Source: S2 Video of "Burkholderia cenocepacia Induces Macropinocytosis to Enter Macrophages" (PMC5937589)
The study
The authors culture mouse bone marrow derived macrophages (BALB/c) with the opportunistic bacterium Burkholderia cenocepacia and use electron microscopy, live imaging, inhibitors and a secretion-system mutant to study how the bacterium gets into these cells and where it is afterwards.

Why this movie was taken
It is the later of two live recordings of the interaction. Bacteria (strain MH1K, a gentamicin-sensitive derivative of clinical isolate K56-2; the methods name this strain for time-lapse) were added at 100 per macrophage for an initial 15 min, then the cells were recorded for a further 20 min. No inhibitor is mentioned. Single panel, phase contrast, 60x lens, greyscale; no fluorescent marker. The frame interval is unsure: the methods say 10 s, the figure legend 30 s. The file has 72 frames, about 30 of them distinct, so many are repeats. No clock, label or scale bar is visible in the first and last frames.

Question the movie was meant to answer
Where are bacteria relative to the macrophage during this period, and how do they and their surroundings behave over time?

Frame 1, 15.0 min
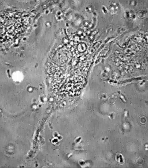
A bone marrow derived macrophage, drawn out into one long process and flanked by two neighbours, is meeting *Burkholderia cenocepacia*, a motile rod that can survive inside these phagocytes. Macrophages normally take in particles by pushing actin-driven membrane around them, either as a tight phagocytic cup or as ruffles that close over a gulp of fluid as a macropinosome. The new compartment then usually shrinks, acidifies and fuses with lysosomes; in other work, this bacterium's vacuole delays acidification and lysosome fusion (PMC7534305). The recording should show whether bacteria stay at the surface, sit in tight or roomy vacuoles, or move freely, and whether those vacuoles change.

After about 15 minutes of contact, at least one bacterium already appears to be internalised: a dark rod lies in a round, phase-bright vacuole much wider than itself, within the granule-rich cytoplasm. That roominess suggests fluid was taken in with the bacterium, or that the vacuole swelled afterwards; a single phase image cannot separate these, nor strictly exclude a rod lying above or below the vacuole. Smaller phase-bright vesicles crowd around it, probably macropinosomes or endosomes, though some could be lipid droplets. Other dark rods remain outside, so uptake is incomplete. The cell is still spread and attached, with no obvious blebbing or rounding.

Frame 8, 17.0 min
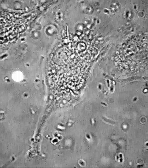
The enclosed bacterium is changing its orientation inside a vacuole that holds its size and place. The rod first lies along one axis, then tilts, and by now points in a clearly different direction, while the vacuole's round rim stays beside the nucleus. Because the rod turns yet remains within that rim, the earlier worry that it merely lay above or below the vacuole is weaker. The membrane evidently does not grip the bacterium, as a tight phagosome would; the lumen is probably fluid. Flagella could drive the turning, but so could Brownian motion or a tumbling dead cell. Over these two minutes the vacuole shows no shrinkage or fusion.

The macrophage's surface is also active: folds along the margin facing its neighbour flatten, probably actin-driven ruffles subsiding, and the tip of its long process spreads into an irregular foot. Most outside rods change position, whereas a few stay put, probably stuck to the substrate. No new entry is visible.

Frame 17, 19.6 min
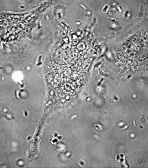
The enclosed bacterium keeps turning, now evidently in three dimensions. The rod looks like a compact dot, as if seen end-on, then lies crosswise, tilts steeply and looks short again, while the vacuole holds its place beside the nucleus. The compartment must therefore be roomy in depth as well as width. Its membrane still shows no clear shrinkage or fusion, so any exchange with endosomes is too small to see here. Turning alone still cannot show that the bacterium is alive or swimming.

The macrophage is remodelling its surface. The slender projection at its upper end bends into a loop and gives way to a broader, curled fold that stays rooted in the margin, and a new fold rises on the margin facing its neighbour, where earlier ones had subsided. These are probably actin-driven ruffles, which could trap fluid and nearby bacteria, but none visibly closes over a rod. The foot of the long process narrows again, so its spreading was transient. Outside, most rods move about, while the small clump beside the process stays put.

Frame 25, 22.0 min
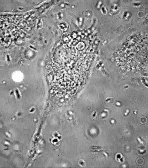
The macrophage keeps its bacterium in the same roomy vacuole while its margin goes through another ruffling cycle. The enclosed rod tilts, looks short and compact as if nearly end-on, then lies obliquely again. The vacuole's place and width barely change, so seven minutes into the recording it still shows no shrinkage or visible fusion.

On the side facing the neighbour, the fold rounds up into two phase-bright bodies that vanish within about a minute, leaving a smoother edge. They were probably curling ruffles or short-lived fluid-filled pockets, though out-of-focus bacteria could look similar. Phase-bright vesicles now line the upper margin more distinctly, consistent with macropinosomes but not proof of new uptake.

Rods near the lower part of that side linger, suggesting adhesion without entry. Just outside the upper margin, the curled fold that grew from the slender projection rolls its tip into a ring with a dark centre, on a stalk that is clear at first and fainter later. The ring is therefore probably membrane curling on itself; a bacterium held in the curl is possible but not resolved. The long process draws out into a thinner, longer tip.

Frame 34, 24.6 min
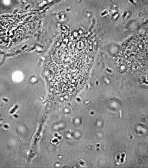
The macrophage still holds its bacterium loosely: the rod lies almost crosswise, then swings upright by the end, while the vacuole keeps its place beside the nucleus. Nearly ten minutes in, the compartment has not shrunk onto its contents; its rim is as wide as it was at the start of this interval. When sharpest, the rod shows a faint waist, perhaps a dividing cell or two end to end, but the image cannot settle this.

At the upper margin, the ring at the tip of the curled fold stays put on its short stalk, then lengthens. Its persistence favours a rolled surface fold, with or without a bacterium tethered in it. It has not been drawn inward.

The neighbouring macrophage raises a long folded edge toward this cell, probably an actin-driven ruffle, with dark rod-like segments along it that may be bacteria. Bright bodies touch the margin of the central cell on that side, but none visibly enters.

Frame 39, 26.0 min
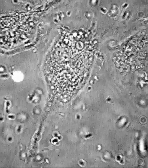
The macrophage still has the bacterium loosely enclosed: the rod stays roughly upright, then leans slightly, within a round vacuole that keeps its width and its place beside the nucleus. Eleven minutes in, the compartment has neither tightened nor visibly fused, though content exchange too small to change its outline would be missed.

The cell surface changes faster than the vacuole. The stalked, ring-tipped body at the upper corner becomes a pointed fold at the same spot, then flattens by the end, as a ruffle would when it sinks back; no bacterium or vacuole is left inside the margin there. A new curled, granular fold pushes out toward the right-hand neighbour. Both are probably actin-driven, and neither visibly closes over a rod. The left-hand neighbour's irregular edge becomes a continuous, thick, hooked border, so its ruffle is also being remodelled.

The foot of the long process flares, then is partly hidden by bacteria out of focus. Rods beside the lower margin come and go, suggesting brief contact rather than committed uptake. Bright vesicles still line the upper margin.

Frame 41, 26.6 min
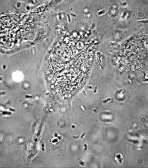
The macrophage leaves its bacterium in the same loose vacuole: over about half a minute the rod stays near upright, and the round rim keeps its width and its place beside the nucleus. Surface membrane again moves faster. The granular fold facing the right-hand neighbour draws together into a narrow, sharp-edged loop with a pointed lower end, probably an actin-driven ruffle folding back on itself. It could be trapping fluid, but no closed vacuole or captured rod is visible. A long oblique line now crosses the cell body below the nucleus, rising toward that side, perhaps a fold of the upper surface. The left-hand neighbour's thick hooked border breaks up and flattens, and the right-hand neighbour's rounded curl gives way to smaller folds, so all three cells are remodelling their edges.

Most of the bacteria outside are rearranged, many drifting out of focus, which fits suspended cells moved by swimming, Brownian motion or flow. Two lie beside the lower right margin without visibly entering. Bright bodies lie over the foot of the long process, so its width cannot be read.

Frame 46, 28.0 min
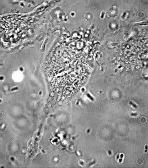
The macrophage takes the loop of membrane facing its right-hand neighbour apart without visibly making a lasting vacuole from it. The loop thins to a hooked strand, then by the end it is a small rounded curl beside the margin with a thin trailing tail. This fits an actin-driven ruffle collapsing and being partly drawn back. A bright patch shows just inside the margin beside the strand at 27.5 min, but it has no rim and is gone or much smaller at 28.0, so it was at most a brief pocket of fluid; no rod is seen trapped. In the lower cytoplasm a short pair of dark and bright bands now stands out. The left-hand neighbour's edge also breaks into thin folds, with a narrow, elongated fold or rod now lying between the two cells.

The enclosed bacterium turns short and nearly crosswise, then is faint and near upright, in the same round vacuole beside the nucleus. The lumen looks brighter and the rim darker at the end, which a focus shift could explain, so this is not evidence of maturation.

Outside, one bacterium, probably seen end-on, touches the lower right margin, with a rod close by; this is contact, not entry. More bodies gather around the clump beside the process, perhaps sticking there or only drifting past.

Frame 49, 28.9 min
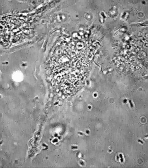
The macrophage keeps its bacterium in the same roomy vacuole, where the rod now looks short and crosswise, surrounded by clear lumen. The compartment therefore still allows rotation nearly 14 minutes in. Its outline is no more than slightly narrower, within what focus could produce, so there is no sign of tightening.

The fold facing the right-hand neighbour sinks back into the irregular margin, but its thin tail persists and now reaches bright bodies between the cells. My earlier reading of that strand being drawn back fits only the curl; the tail may be a retraction fibre or a filopodium-like extension. A bright patch appears within the granular cytoplasm, perhaps a fluid-filled vacuole or something lying above the cell.

The rod beside the lower right margin has moved off, but one dark body, probably a bacterium, still touches that margin slightly higher up; it may be the one seen end-on before, and it has not visibly entered. Another rod lies at the base of the long process, over or beside thin cytoplasm. The clump loses most of its recent arrivals while its core stays, so they were probably passing by. A bent pair of bacteria lies against the foot.

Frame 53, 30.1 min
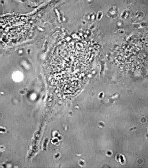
The macrophage still holds its bacterium loosely: the rod fades within a rounder outline, then reappears oblique, so it has turned again from its crosswise position. The vacuole stays beside the nucleus, and its slightly oval rim is within what focus could produce. Fifteen minutes in, the compartment shows no visible tightening or fusion.

On the side facing the right-hand neighbour, the thin tail disappears within about half a minute. A small curl and then a slender, separate-looking strip take its place, so a stable retraction fibre is less likely than short-lived ruffle membrane, though the strip could be a bacterium. The bright patch over the cytoplasm also vanishes, making a lasting new vacuole unlikely.

A dark bacterium stays in contact with the lower right margin at 29.5 min and is gone by 30.1, so this contact lasted longer than most yet shows no entry. The rod at the base of the long process leaves or loses focus. Beside the foot, the bent pair of bacteria straightens into one line parallel to the process, probably a joined pair flexing while loosely attached nearby, as the foot itself narrows again.

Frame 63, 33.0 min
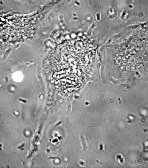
The macrophage still holds its bacterium loosely 18 minutes in: the rod shrinks to a compact dot, as if end-on, lies obliquely again, blurs, then reappears oblique. The vacuole stays beside the nucleus; its lumen brightens for a moment, but its rim ends as wide as it began, so it has neither swollen nor shrunk here.

The cell's edge extends on several sides. The strip facing the right-hand neighbour stays, then lengthens into paired thin lines that seem joined to the upper corner, so a membrane fold now fits better than the bacterium I allowed for. A slender projection also lengthens from the upper end, and thin parallel spikes appear at the lower margin, where a short rod lies close by in the last images.

A rimmed, phase-bright body appears at the upper left margin in the last image, possibly a new macropinosome, but an out-of-focus bacterium could look similar. Deeper in, the short bands seen earlier in the lower cytoplasm multiply into a stack of parallel, curving bands, perhaps aligned organelles or surface wrinkles.

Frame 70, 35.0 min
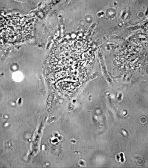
The macrophage still keeps its vacuole beside the nucleus at 20 minutes, but the rim fades and the rod inside is no longer distinct. The outline measures only a few per cent narrower, and lost focus is likelier than contraction, lysis or escape. Across the recording, the vacuole never clearly tightened around its bacterium.

The rimmed body at the upper left margin is gone within about half a minute, while similar blurred bodies lie just outside; an out-of-focus bacterium now fits better than a macropinosome. A paired fold then lies there, shortening by the end. Facing the right-hand neighbour, the paired strip stays joined to the corner and lengthens into a thicker projection, supporting a membrane fold, and thin strands from the same corner reach toward that neighbour. The parallel bands deeper in reorganise into a curved line around a lens-shaped granular area, possibly a dorsal fold; aligned organelles now fit less well.

At the lower margin a dark bacterium lies along the edge, then just beyond it, and ends compact, probably end-on, beside a small loop where the spikes were. It lingers for over a minute, but it ends outside the edge and no closed vacuole forms, so this is adhesion or an attempted capture, not uptake.

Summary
Macrophages take in bacteria by moving actin-driven membrane around them, either tightly or as ruffles that also enclose fluid. This movie starts after such an entry: at 15.0 min one rod already lies in a round, phase-bright vacuole beside the probable nucleus. The rod is oblique at 22.0 min, upright at 26.6 and short and crosswise at 28.9, so the membrane does not grip it. The vacuole's diameter falls by less than a tenth, which focus could explain. It shifts by under half its own width toward the upper margin, as does the bright vesicle beside it. It shows no clear tightening or fusion before it blurs at 35.0 min.

The cell surface changes much faster. Folds facing the neighbours rise, curl and collapse within a minute or two, such as the loop at 26.6 min, reduced to a curl by 28.0. A slower fold at the upper end curls into a stalked ring by 20.5 min and flattens by 26.0 without being drawn in. The foot of the long process widens and narrows repeatedly. Bacteria touch the margin and leave, or linger there for about a minute, but none is seen entering. The macrophage stays spread, without obvious blebbing.

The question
The movie answers this partly. Most visible bacteria remain outside, drifting or briefly touching the cell. At least one appears to be inside, in a fluid-like vacuole just wide enough for it to turn end over end; 15.0, 22.0, 26.6 and 28.9 min show this best. Its turning within a persistent rim argues against a rod merely overlying the cell. The vacuole stays nearly constant through the recording, while the surrounding membrane ruffles continually.

The movie does not show how this bacterium entered, whether it is alive or swimming, or whether the vacuole matured. The final frame cannot show escape, because the rim and rod lose focus. Only one vacuole is followed. All times assume a 20 min recording; 30 distinct images at 30 s would span about 15 min, and at 10 s only about 5.

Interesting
The vacuole stays roomy. In other work, macropinosomes of bone marrow derived macrophages shrank to about a fifth of their volume between 5 and 15 min after growth factor stimulation (PMC9203271); this one loses at most about a quarter. It may have delayed maturation, as this bacterium's vacuoles do elsewhere (PMC7534305), influx may balance fluid loss, or most shrinkage may have come earlier. The constancy is fairly certain, the cause is not. Dextran loaded during infection, with Rab5, Rab7 and LAMP1 reporters and a pH probe, could test this against killed bacteria. Two bright vesicles at the upper margin also persist throughout, so they may be lipid droplets or stable endosomes rather than fresh macropinosomes.

The enclosed rod keeps reorienting. This could be flagellar swimming or Brownian motion; I am confident of the turning but not its source, especially with sparse, uncertain frame timing. Fast imaging of live, killed and flagellum-deficient bacteria would separate these. The faint waist seen between 22 and 25 min could be division, a weak suggestion that longer imaging with a membrane dye could check.

Ruffling and contact do not lead to visible entry despite many bacteria. Uptake may be a rare capture event, or may have slowed after the first minutes; confidence is low for one cell. Actin-reporter macrophages with fluorescent bacteria, stained inside versus outside, could measure captures per contact over time.

